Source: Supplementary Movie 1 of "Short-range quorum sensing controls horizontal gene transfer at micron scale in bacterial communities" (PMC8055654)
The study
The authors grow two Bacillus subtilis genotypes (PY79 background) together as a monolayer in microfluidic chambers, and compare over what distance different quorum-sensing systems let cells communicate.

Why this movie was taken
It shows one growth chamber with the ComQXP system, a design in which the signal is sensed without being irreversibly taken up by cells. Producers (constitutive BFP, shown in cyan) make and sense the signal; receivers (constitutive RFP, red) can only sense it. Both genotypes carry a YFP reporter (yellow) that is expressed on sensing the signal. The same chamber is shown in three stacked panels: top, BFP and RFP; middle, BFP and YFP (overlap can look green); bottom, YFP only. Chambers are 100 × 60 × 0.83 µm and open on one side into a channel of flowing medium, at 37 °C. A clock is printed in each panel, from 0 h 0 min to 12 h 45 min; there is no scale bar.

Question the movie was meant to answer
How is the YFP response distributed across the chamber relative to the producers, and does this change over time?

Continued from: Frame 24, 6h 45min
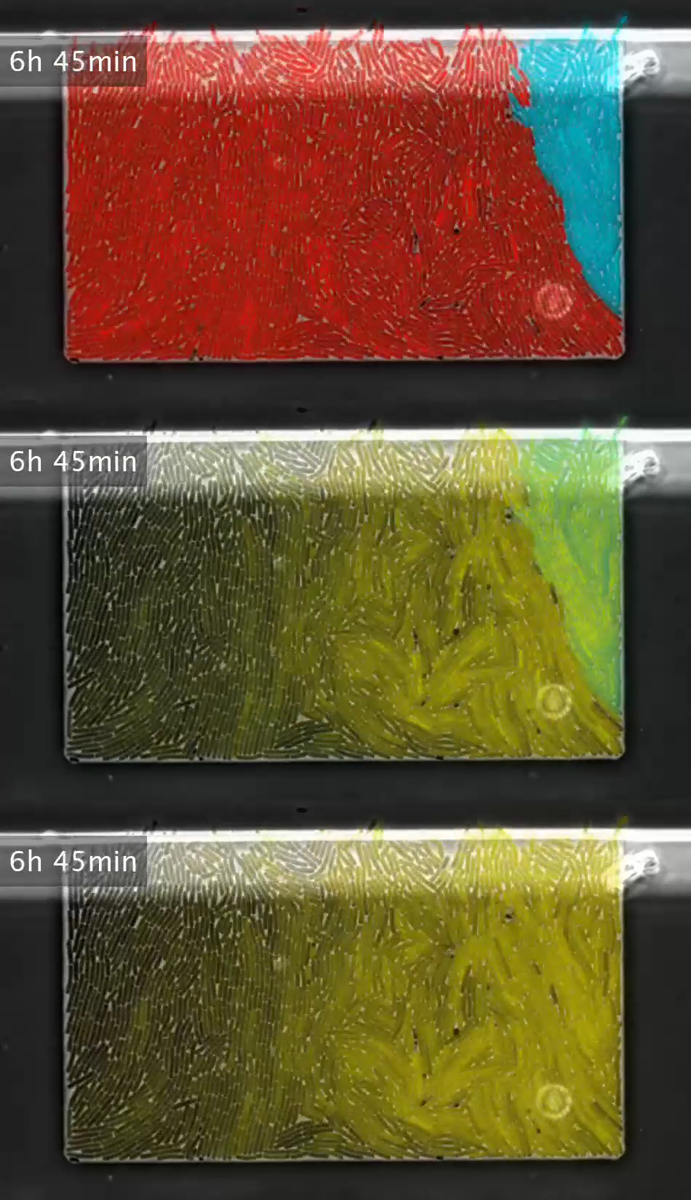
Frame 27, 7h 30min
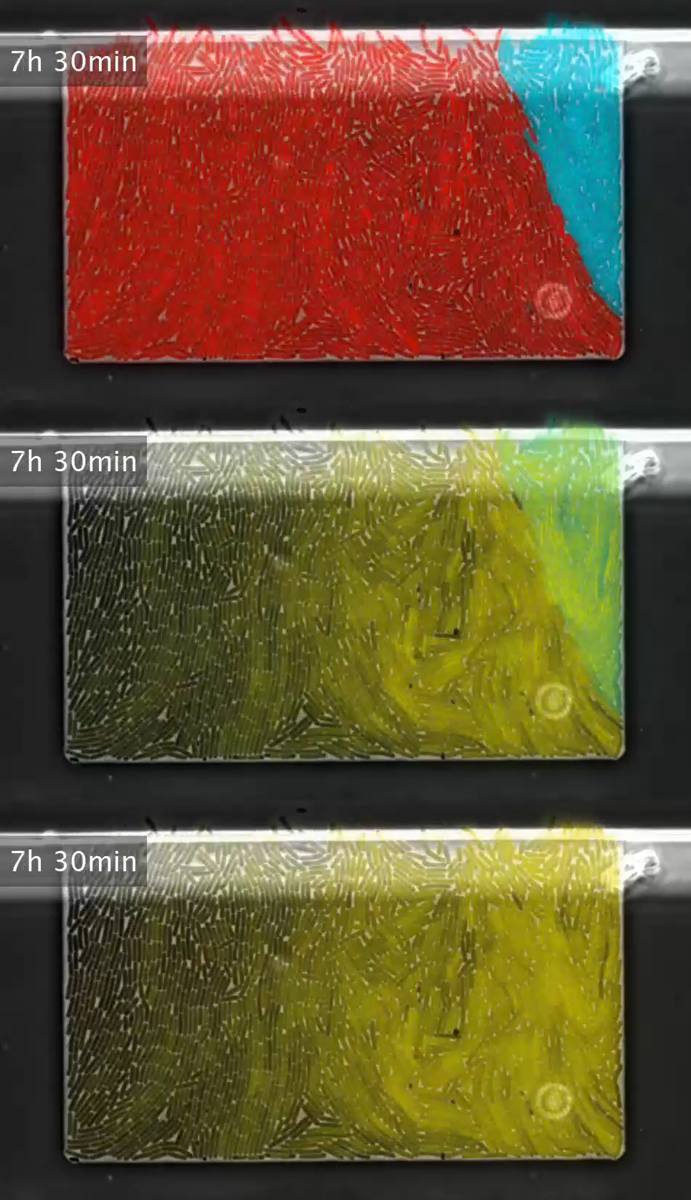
The community keeps its ComX response while a lineage of poor responders expands inside the bright zone. Over these 45 minutes, to 6 h 30 min, the short group of low-YFP receivers just outward of the stuck body stretches from about 10 µm into a narrow file more than 20 µm long, reaching toward the opening. These cells sit near the producers and keep their RFP, while brighter neighbours flank them, so low ComX supply or general cell damage is an unlikely cause. Bright cells need not have gone dark: already dim cells probably multiplied, and outflow drew their descendants into a file. A dim rod lies crosswise against the stuck body, probably held there; whether it founds the file is a guess.

Producers regain about 4 µm at the mouth, and the interlocked cells give way to a smoother border, while the deep border barely moves. YFP still fades mid-chamber toward the far wall, so neither event visibly changes the range of signalling.

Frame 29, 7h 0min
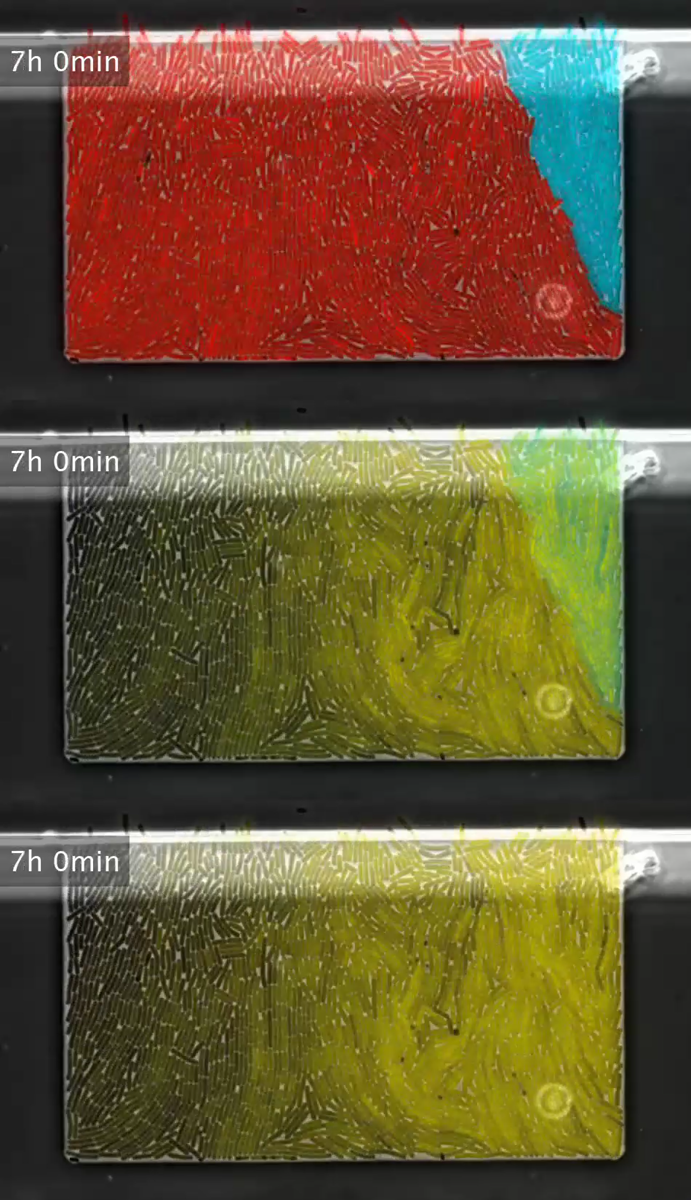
The community holds its ComX response steady while the lineage of poor responders is replenished rather than simply flushed out. This is 7 h, half an hour on. The low-YFP rod that lay crosswise on the stuck body pivots outward about it, so the now thinner low-YFP file starts at the body with a hook. Its persistence among bright neighbours while cells flow outward suggests that slow-moving cells at its inner end keep feeding it, and supports inherited low reporter expression over a local lack of ComX.

In the dim half, a dark rod low in RFP appears to travel roughly 9 µm toward the opening within about 15 minutes. If it is the same cell, its speed fits passive transport by neighbours doubling about every 40 minutes.

Receivers regain about 1 µm at the mouth and the border turns jagged, another reversible jostle. Low-YFP producers form a file along the side wall, again showing that making ComX does not guarantee strong reporter expression. YFP still fades mid-chamber, so signalling range has not visibly changed.

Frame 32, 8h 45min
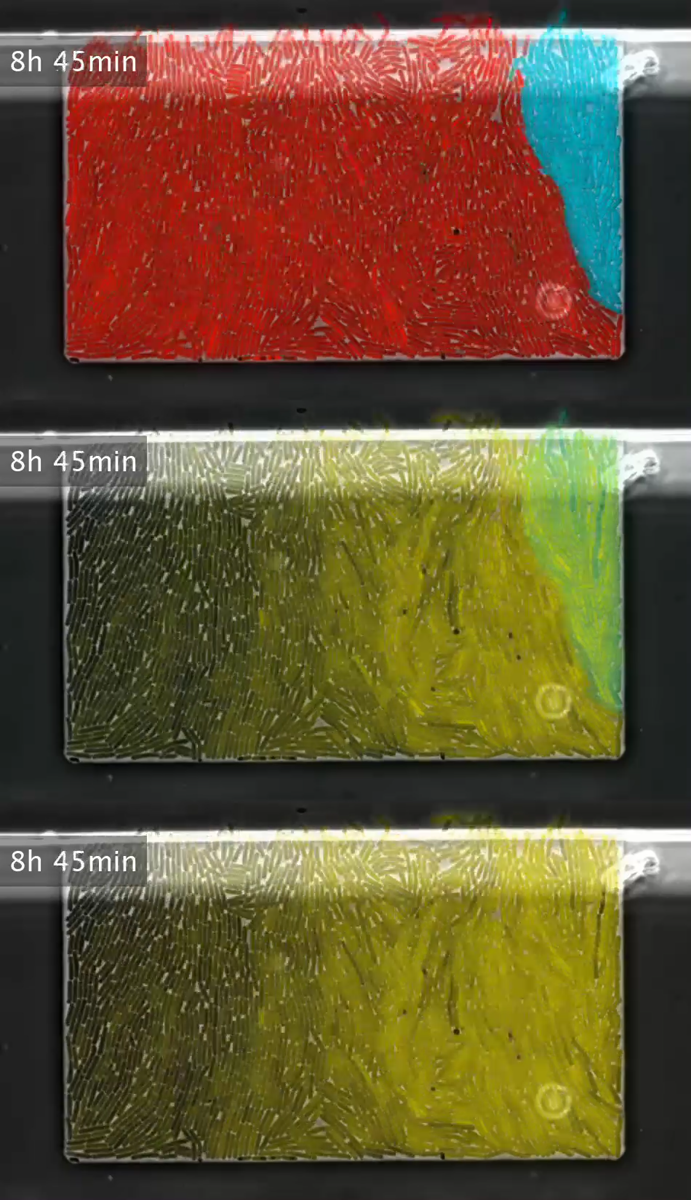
The community keeps its ComX response even as the producer patch narrows at the mouth. This is 7 h 45 min, about 45 minutes on. Most of the narrowing at the mouth comes within 15 minutes, when receivers push the outer border in by roughly 5 µm; producers then recover slightly. The deep border barely moves, so the lasting source remains.

YFP reach does not shrink. Mid-chamber receivers even look a little brighter, and a fairly straight step against dim files has re-formed nearby, probably lineage texture again.

The hooked file of poor responders breaks up: a short dim file still trails from the stuck body, with separate dim streaks nearby. Outflow thus seems to disperse this lineage while inner cells keep feeding part of it.

Near the border, several dark rods low in RFP and YFP appear among receivers, and 15 minutes later mainly small dark dots remain. They may be dying cells that collapsed or lysed, though transport could contribute. Their bright neighbours show no loss of response.

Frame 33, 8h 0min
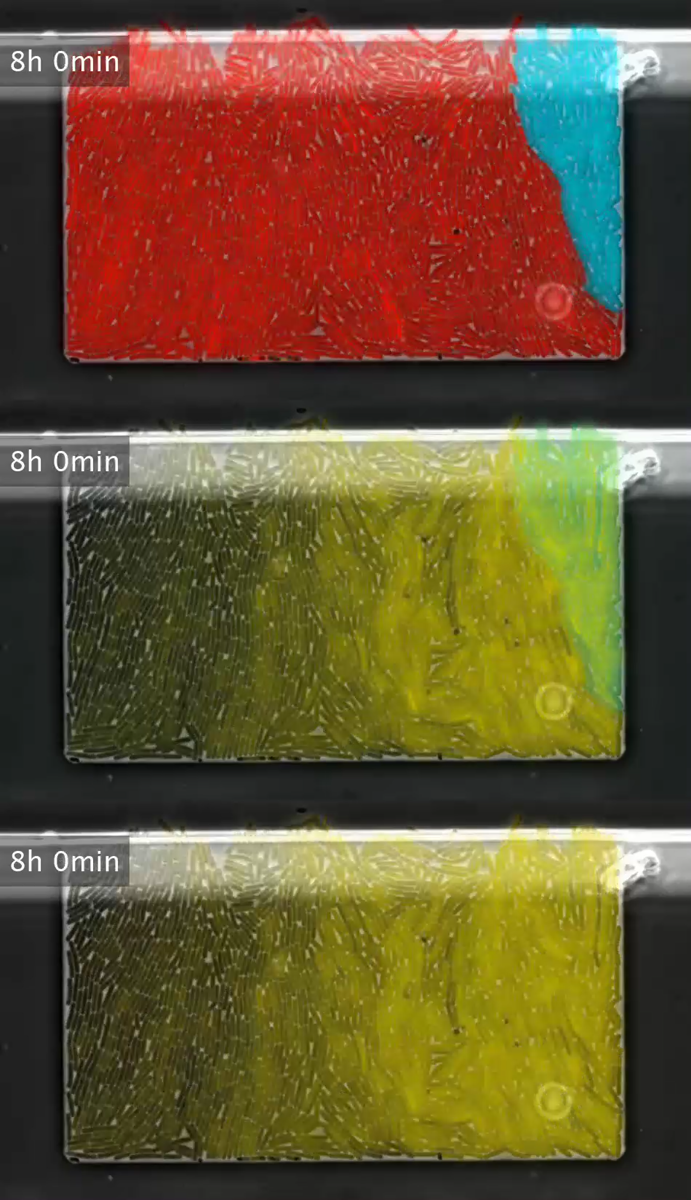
The community keeps its broad ComX response while outflow removes some poor-responder lineages and their inner founders renew others. Only 15 minutes have passed, to 8 h. Separate dim streaks among the bright receivers are fewer or blurred by softer focus, but a dim file still trails outward from the stuck dark body. The low-YFP producer file along the side wall also persists, stretching toward the mouth. The stuck body has not moved, whereas another dark body appears to have travelled about 5 µm toward the opening, so neighbours are flowing past a fixed obstacle. Just behind it, receivers now lie crosswise, perhaps because files buckle against it as they grow.

The brightest receivers now begin closer to the producers, with intermediate cells beyond. This is quick for a stable reporter to track falling ComX, so rearranged lineages, or the focus change, are likelier. Producers regain about 1 µm at the mouth and lose their protruding chains, while the deep source stays fixed.

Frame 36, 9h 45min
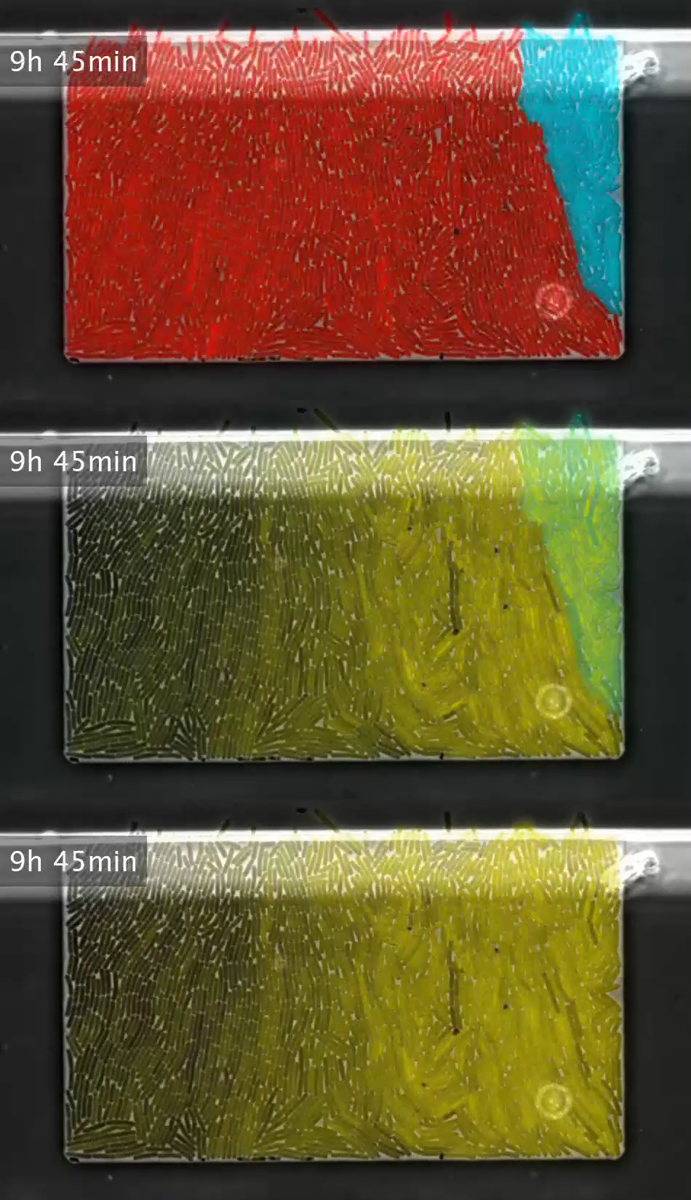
The community keeps the reach of its ComX response while poor responders persist, even right beside the source. This is 8 h 45 min, 45 minutes on. The low-YFP file stays tethered to the stuck body but straightens and darkens, as expected if inner founders keep feeding it. A second dim receiver file runs along the producer border, where ComX should be plentiful, strengthening the case for inherited low expression over weak signal.

A small dark dot between them drifts outward about 3–4 µm per 15 minutes, then about 6 µm, as expected when a passive body nears the faster-moving mouth; this is the drift that cells doubling roughly every 65–90 minutes behind it would give. The crosswise receivers behind the stuck body realign and their gaps close, so growth resolves such buckling.

The brightest receivers still begin at the nearer position noted last time, making a focus artefact less likely. Receivers gain about 2 µm along the outer border, while the deep source barely moves and YFP reach does not shrink.

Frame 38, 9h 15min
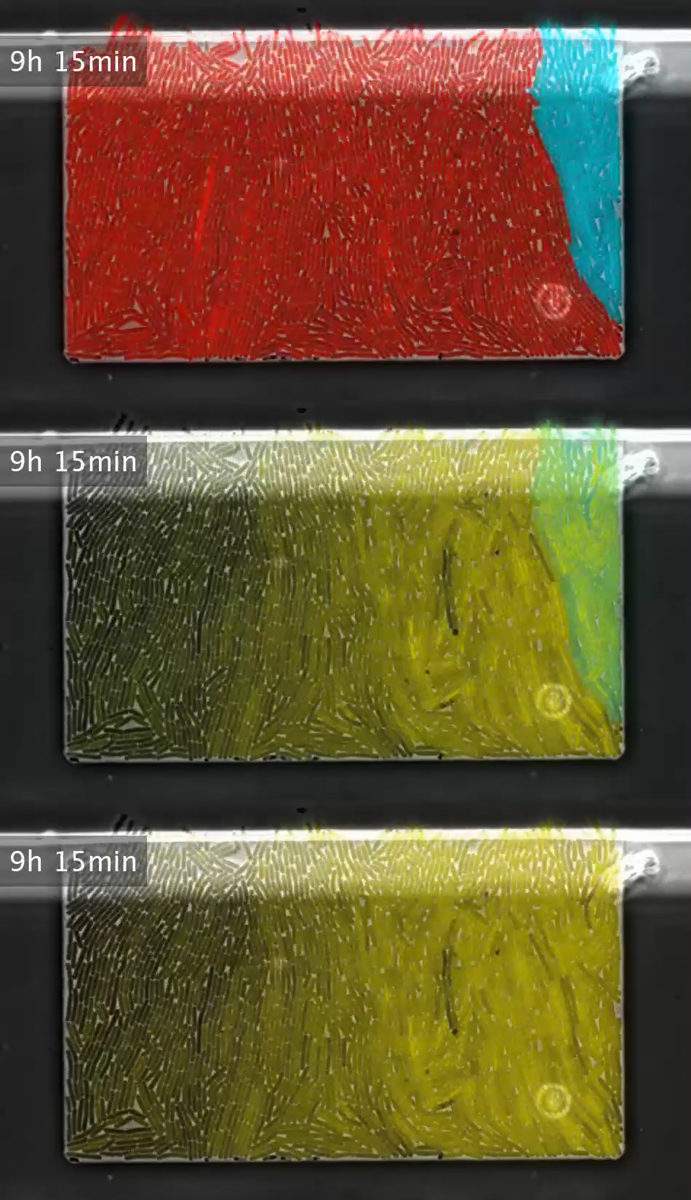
The community keeps the reach of its ComX response while lineages with unusual reporter levels keep being fed from inside. The low-YFP file stays tethered to the stuck body, lengthens to roughly 14 µm and bows sideways, as if neighbouring files push unevenly on it. The dim receivers along the producer border also persist, so poor response beside the source is not a passing state. In the dim half, a thin receiver filament about 15 µm long, with no visible septa, slides outward. It is RFP-rich and darker in YFP than its neighbours along its whole length. RFP is constitutive, so a cell that keeps making it but hardly grows or divides would accumulate it; probably this is a stressed cell rather than a report of local ComX.

The outer dark dot leaves, and an inner one travels roughly 10 µm along the same path, so outflow remains brisk. Producers spread slightly at the mouth, then receivers gain about 3–4 µm overall there. The inner tip of the producer patch edges about 1 µm toward the back wall, and YFP reach holds.

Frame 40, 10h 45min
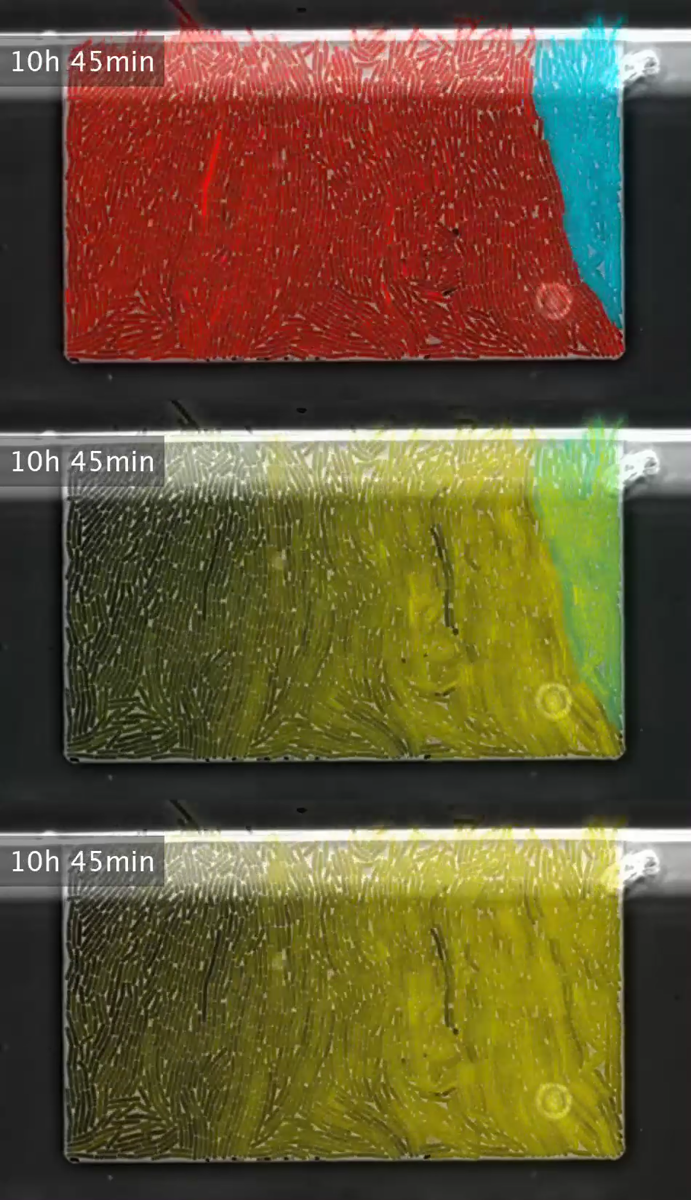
The community keeps its ComX response in place while inner cells keep feeding the odd lineages. This is about 9 h 45 min, half an hour on. The low-YFP file still ends at the stuck body but has lengthened by about 4 µm toward the mouth, kinking at its outer end. This fits poor responders dividing and being drawn out by flow, with inheritance outlasting the exposure to ComX that their bright neighbours share.

In the dim half, the RFP-rich filament slides roughly 6 µm outward but lengthens by only about 1 µm, so it hardly grows while the cells around it do. High RFP with very low YFP in one cell argues against a general loss of expression, and fits constitutive protein piling up in a non-dividing cell. The small dark dot near the producers moves outward and then leaves.

Behind the stuck body, receivers lie crosswise with small gaps again, so buckling there recurs. Producers gain about 2 µm at the mouth, then lose part of it, and the border's kink smooths. Their inner tip edges about 1 µm further toward the back wall, and YFP reach holds.

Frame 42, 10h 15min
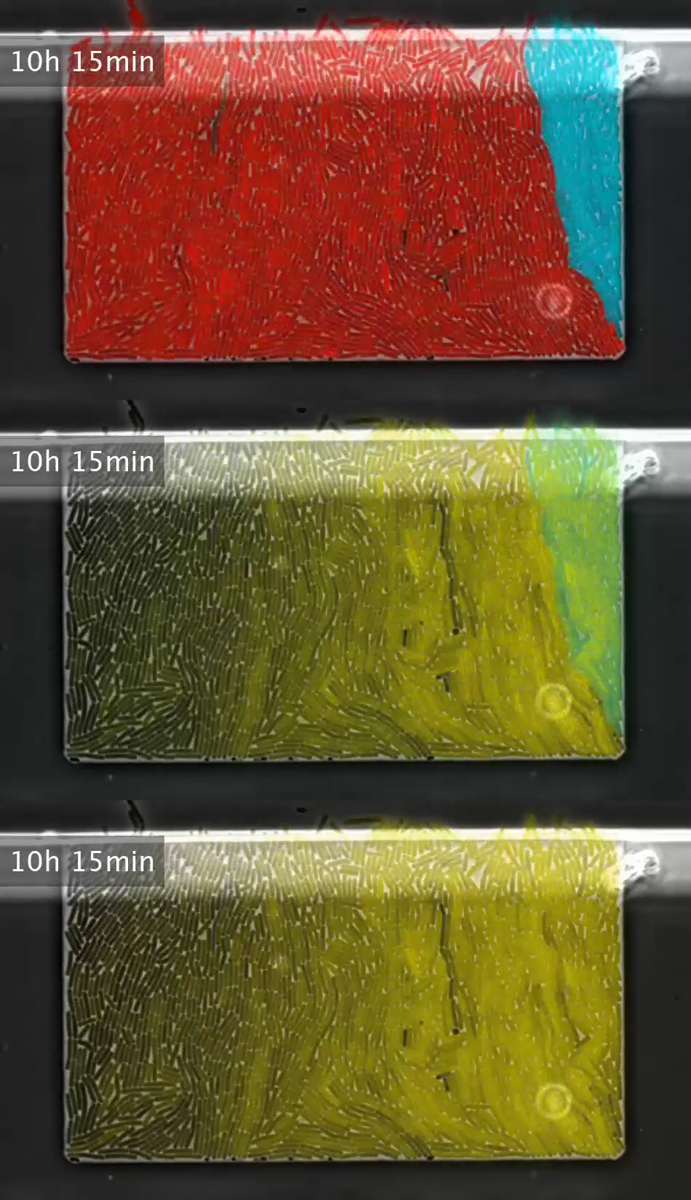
The community holds its ComX response in place while one of its odd cells apparently dies. The RFP-rich filament in the dim half slides about 4 µm outward. Within the next 15 minutes its RFP is gone, and a dark streak lacking RFP lies where it should have travelled. Dilution cannot erase so much RFP that fast, so the filament probably lost its contents, which fits a failing, non-dividing cell. The sheet's RFP had looked steadily dimmer while the filament was present and brightens as it goes, probably display rescaling to the brightest cell.

More rods low in RFP and YFP appear among crosswise receivers behind the stuck body, perhaps cells dying in that buckled zone. The low-YFP file stays tethered there, straighter and reaching toward the mouth. Low-YFP producers now form a streak along the inner border beside bright siblings, again showing that ComX production does not ensure strong response. The border shifts only 1–2 µm at the mouth, while the producers' inner tip edges another micrometre toward the back wall, and YFP reach broadly holds.

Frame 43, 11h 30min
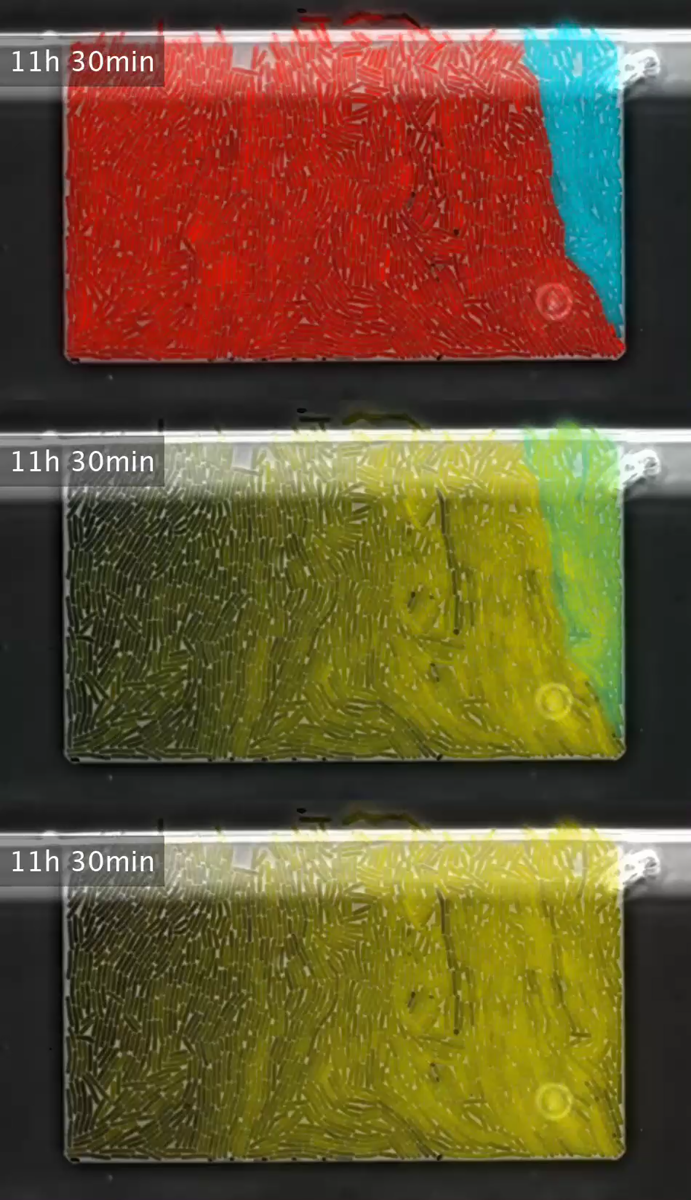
The community keeps its ComX response unchanged while growth-driven flow carries its odd cells outward at speeds set by depth. This is 10 h 30 min, 15 minutes on. A dark rod among the bright receivers travels about 6–7 µm toward the mouth, while a cluster of dark rods deeper in moves only about 2 µm. That suits passive bodies pushed by all the growth behind them, with neighbours doubling roughly every 40–80 minutes. The round body stays fixed, so receivers curl past it in a looser swirl with small gaps.

The low-YFP file remains tethered there and unbroken, reaching about 1 µm nearer the mouth, so its inner cells at least match what outflow removes. Low-YFP producers persist along the inner border. In the dim half, the dark streak near the mouth is gone and a cell-free gap lies close by, possibly left by the dead filament. A bent receiver chain, still carrying some YFP, now lies outside the opening. The producer border barely moves deep inside.

